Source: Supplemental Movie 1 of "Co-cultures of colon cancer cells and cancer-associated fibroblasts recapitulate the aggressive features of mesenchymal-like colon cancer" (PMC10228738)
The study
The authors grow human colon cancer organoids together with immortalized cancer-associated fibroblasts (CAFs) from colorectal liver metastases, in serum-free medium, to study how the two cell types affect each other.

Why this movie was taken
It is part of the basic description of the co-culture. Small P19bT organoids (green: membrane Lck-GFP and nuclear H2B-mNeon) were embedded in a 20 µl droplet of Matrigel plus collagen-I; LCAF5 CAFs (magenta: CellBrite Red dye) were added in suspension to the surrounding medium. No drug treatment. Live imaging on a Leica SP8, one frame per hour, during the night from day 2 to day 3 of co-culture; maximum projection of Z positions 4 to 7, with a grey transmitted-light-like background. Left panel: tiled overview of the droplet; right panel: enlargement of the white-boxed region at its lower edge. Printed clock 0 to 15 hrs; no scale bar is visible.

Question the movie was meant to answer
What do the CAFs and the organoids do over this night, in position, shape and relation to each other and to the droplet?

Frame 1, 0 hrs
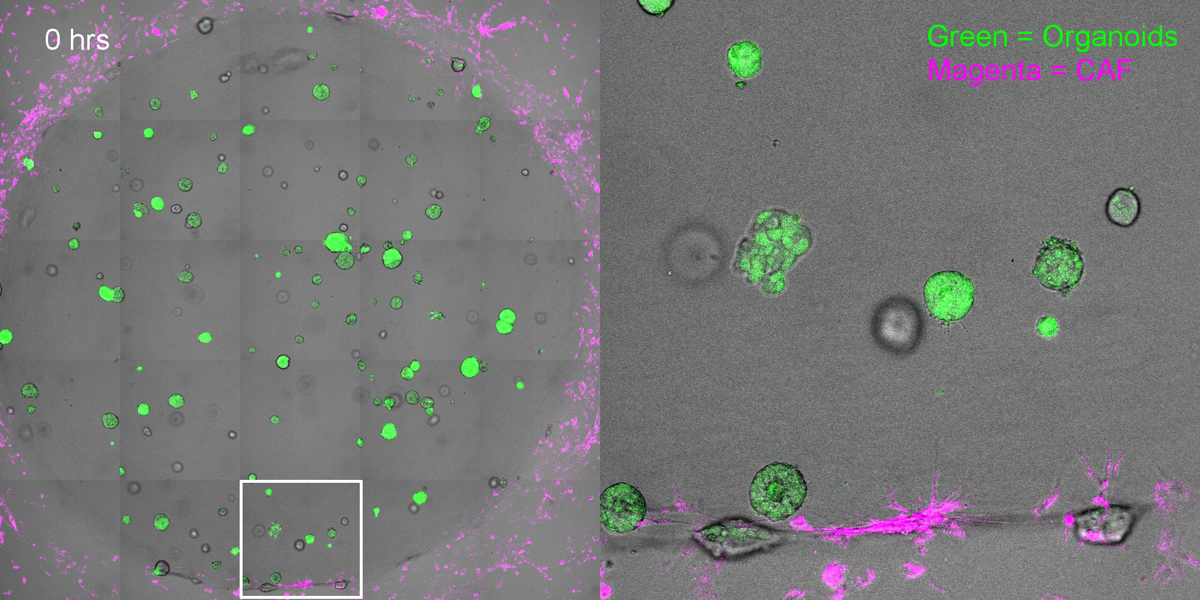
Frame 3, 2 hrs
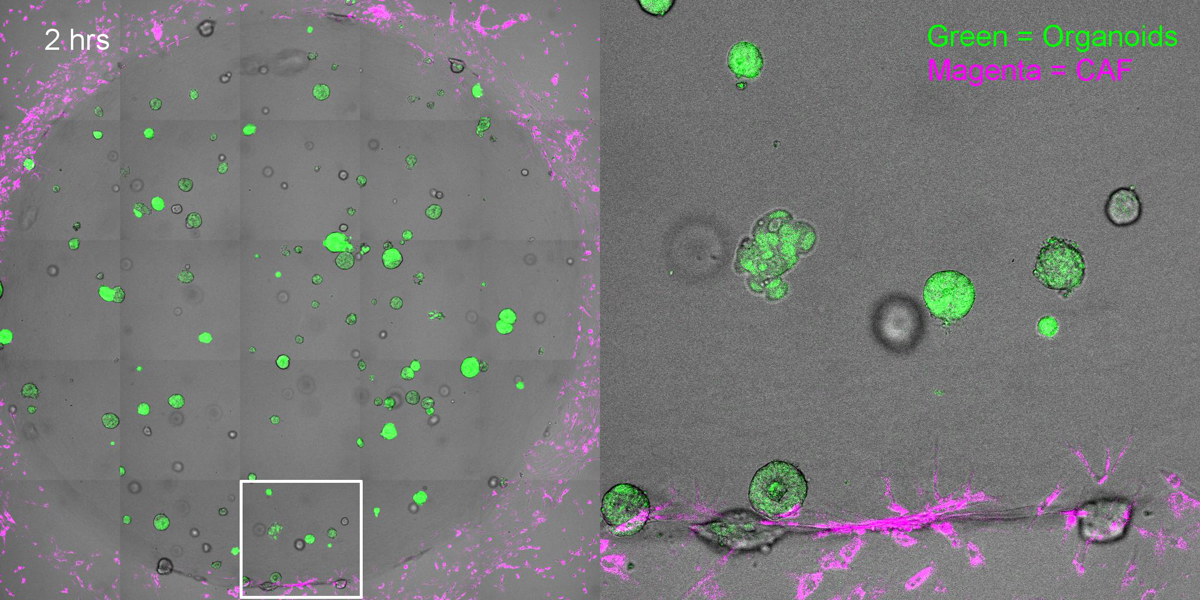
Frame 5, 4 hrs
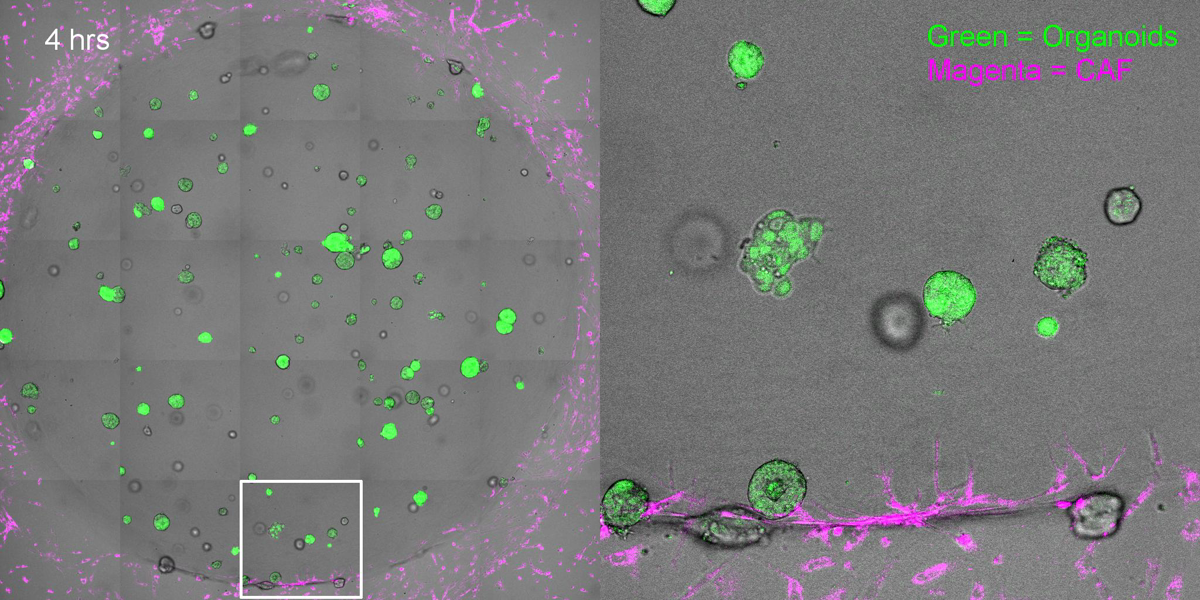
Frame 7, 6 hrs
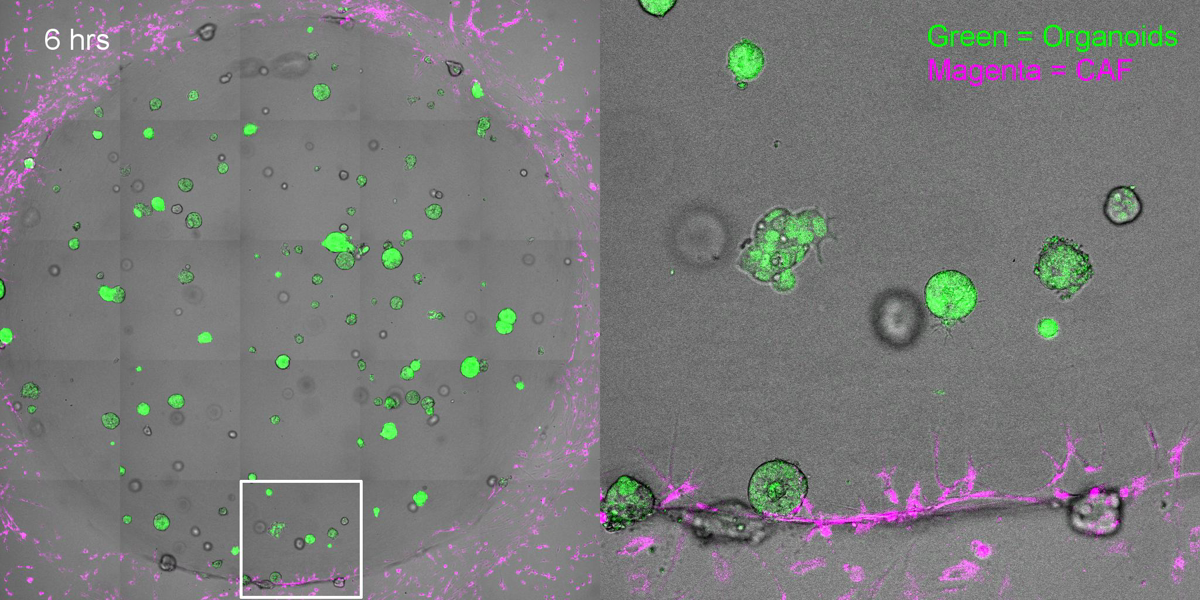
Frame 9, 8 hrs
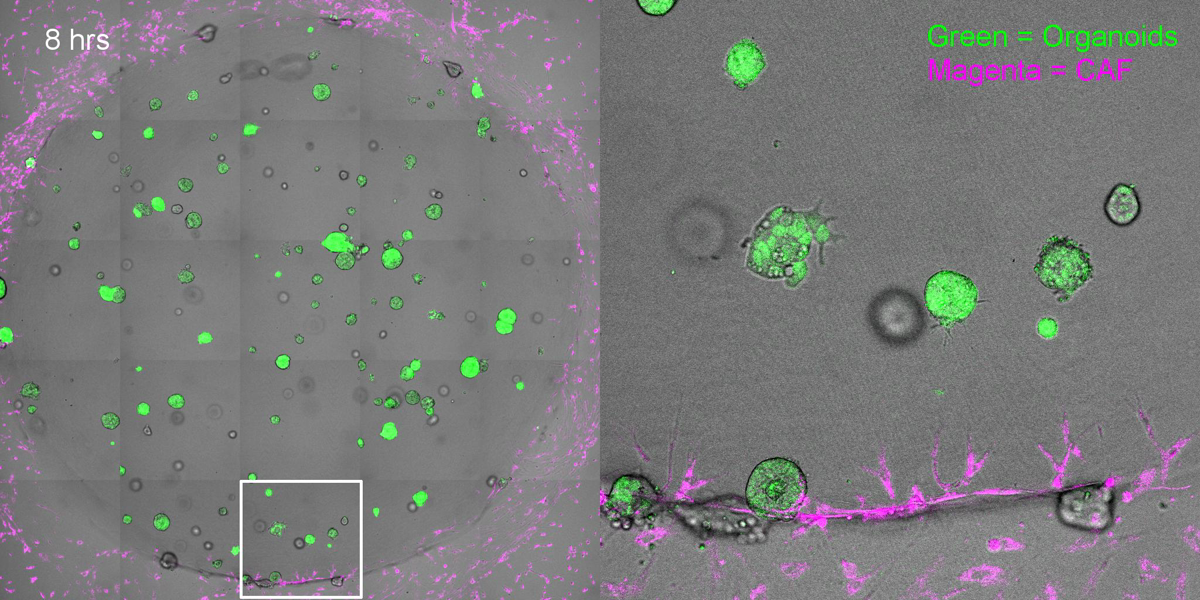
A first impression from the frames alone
Gel displacement scales with defocus, as in a sheared, base-anchored gel. Seen: sharp interior organoids stay in place while blurred bodies drift toward the droplet centre. The faintest, most defocused body (left of the lobed organoid) drifts roughly twice as far as the less defocused ringed body beside the round organoid, although it lies farther from the rim. Distance from the edge alone predicts the reverse. Known: fibroblasts compact collagen, and an adherent base restrains compaction. Inference: the gel is sheared with height, so CAFs at the rim may strain organoids that they never touch. Depth is inferred only from blur, and a change in the gel's curvature could shift defocused images.

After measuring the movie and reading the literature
Upper gel appears to slide over its base
Over 15 hours in one droplet, out-of-focus bodies near the rim drift inward from every side while most sharp organoids at the same distance barely move, as expected if the upper gel contracts over a base held to the dish.

What this movie cannot show comes first. There are no raw Z planes, no beads, no CAF-free movie and only one droplet, so neither height nor cause is tested.

The motion itself is clear. In the enlarged corner, the faint body beside the lobed organoid moves 34 pixels up in 15 hours and the darker ringed body 12, although the faint one is farther from the rim. Sharp organoids and specks mostly move 0 to 3 pixels.

The left panel lets the idea be tested across the droplet. I tracked 96 bodies and kept 94; 93 of these track back to within 2 pixels of their start. In the outer zone, 10 of 10 faint and 10 of 15 moderately blurred bodies move inward at least 2 overview pixels, against 3 of 26 sharp ones. All 17 blurred bodies with a sharp neighbour move further inward than it does. The pattern is present in all four quadrants and fades to nothing near the centre. So stage drift is excluded and rim distance alone is not enough. Grading among blurred bodies is weaker (p = 0.027). My classes were made by eye, and an automatic texture measure failed. Confocal green signal is a less subjective index: outer bodies without it move a median 5.15 pixels, those with it 0.35.

The simplest biology is a dome of collagen and Matrigel stuck to the dish and contracting above it. The focal planes also show CAFs on the dish, so blurred bodies most likely lie higher. Fig. 2B fits: the CAF ring shrinks and by day 3 leaves some organoids outside it. Against a fully fixed base, the rim and the organoids beside it move in. Signs that the dome sinks are mixed: 6 of 8 central faint bodies gain contrast, but 2 of 4 moderately blurred ones lose it. Base focus looks stable. Bending of light by a changing gel or medium surface remains the main rival; constant ring size in two of three bodies speaks against it.

That CAFs are the motor is an inference from the paper's day-8 controls. The paper reports contraction by diameter, not this gradient. Anchored fibroblast domes are known to lose height over a constant base (PMC6650198). What is left as new is the internal displacement map in an organoid droplet with CAFs outside. It is a useful example of known mechanics: organoids may feel different strain by height, and views near the dish would underestimate early contraction.

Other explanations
1. Stage drift or registration: rejected. Sharp bodies have medians near 0 and blurred bodies move in opposite directions on opposite sides.
2. Autofocus drift: unlikely as main cause (about 3%). Two specks and three dish regions keep their sharpness; a third speck, under the faint body, did gain contrast (19 to 44), which speaks weakly for a local change there.
3. Optical shift of transmitted-light images by a changing gel or medium surface: about 12%, mostly as a contributor. It could also be radial and blur-dependent, and most blurred bodies have no green signal, so fluorescence cannot decide. Against: the faint body moves 34 px at ring radius 29-30 px and the ringed one 12 px at 24-25 px. But the third body's ring shrinks 47 to 43 px, and a slope change could shift images at constant defocus. Untested.
4. Independent migration of blurred bodies: under 2%; 24 of 26 outer ones move inward >0.5 px.
5. Rim distance alone: rejected as the sole factor by 17 of 17 pairs, but a real second factor (rho 0.85 with radius among blurred bodies).
6. Passive gel ageing or syneresis: about 10% as a contributor; not testable here.

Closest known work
Nearest: PMC6650198 (opened): anchored fibroblast-populated collagen domes lose apex height and volume with nearly constant base area. Same: dome held at its base and compacting above it. Differs: fibroblasts throughout the gel, no organoids, outline only. Left as new: tracked internal displacement in an organoid droplet with CAFs added outside, depending on blur as well as radius.
PMC6478854 (opened by keyword): single myofibroblasts on 250 um collagen gels displace surface beads far away; no anchored dome or depth gradient seen in the passages read.
PMC6702460 (opened by keyword): usual assays detach the gel from the plate to enable contraction; supports base restraint.
PMC10228738 (source, opened): contraction by diameter.
Only titles and abstract openings seen: PMC12385777, PMC10141529.

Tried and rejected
Template tracking gave 21 px for the faint body; ring fitting replaced it because static specks biased it. Automatic fine/coarse texture failed to separate classes that the eye separates (medians 0.77, 0.84, 0.74) and showed no correlation with drift, so it is not evidence either way. Two faint lower-left tracks (19-20 px) were dropped as ambiguous, and (290,60) failed backward tracking. Blur classes were made by eye with both end frames seen, not blind; unlabelled in-focus bodies may be misfiled by the green index. Bodies share one gel, so p values overstate independence.

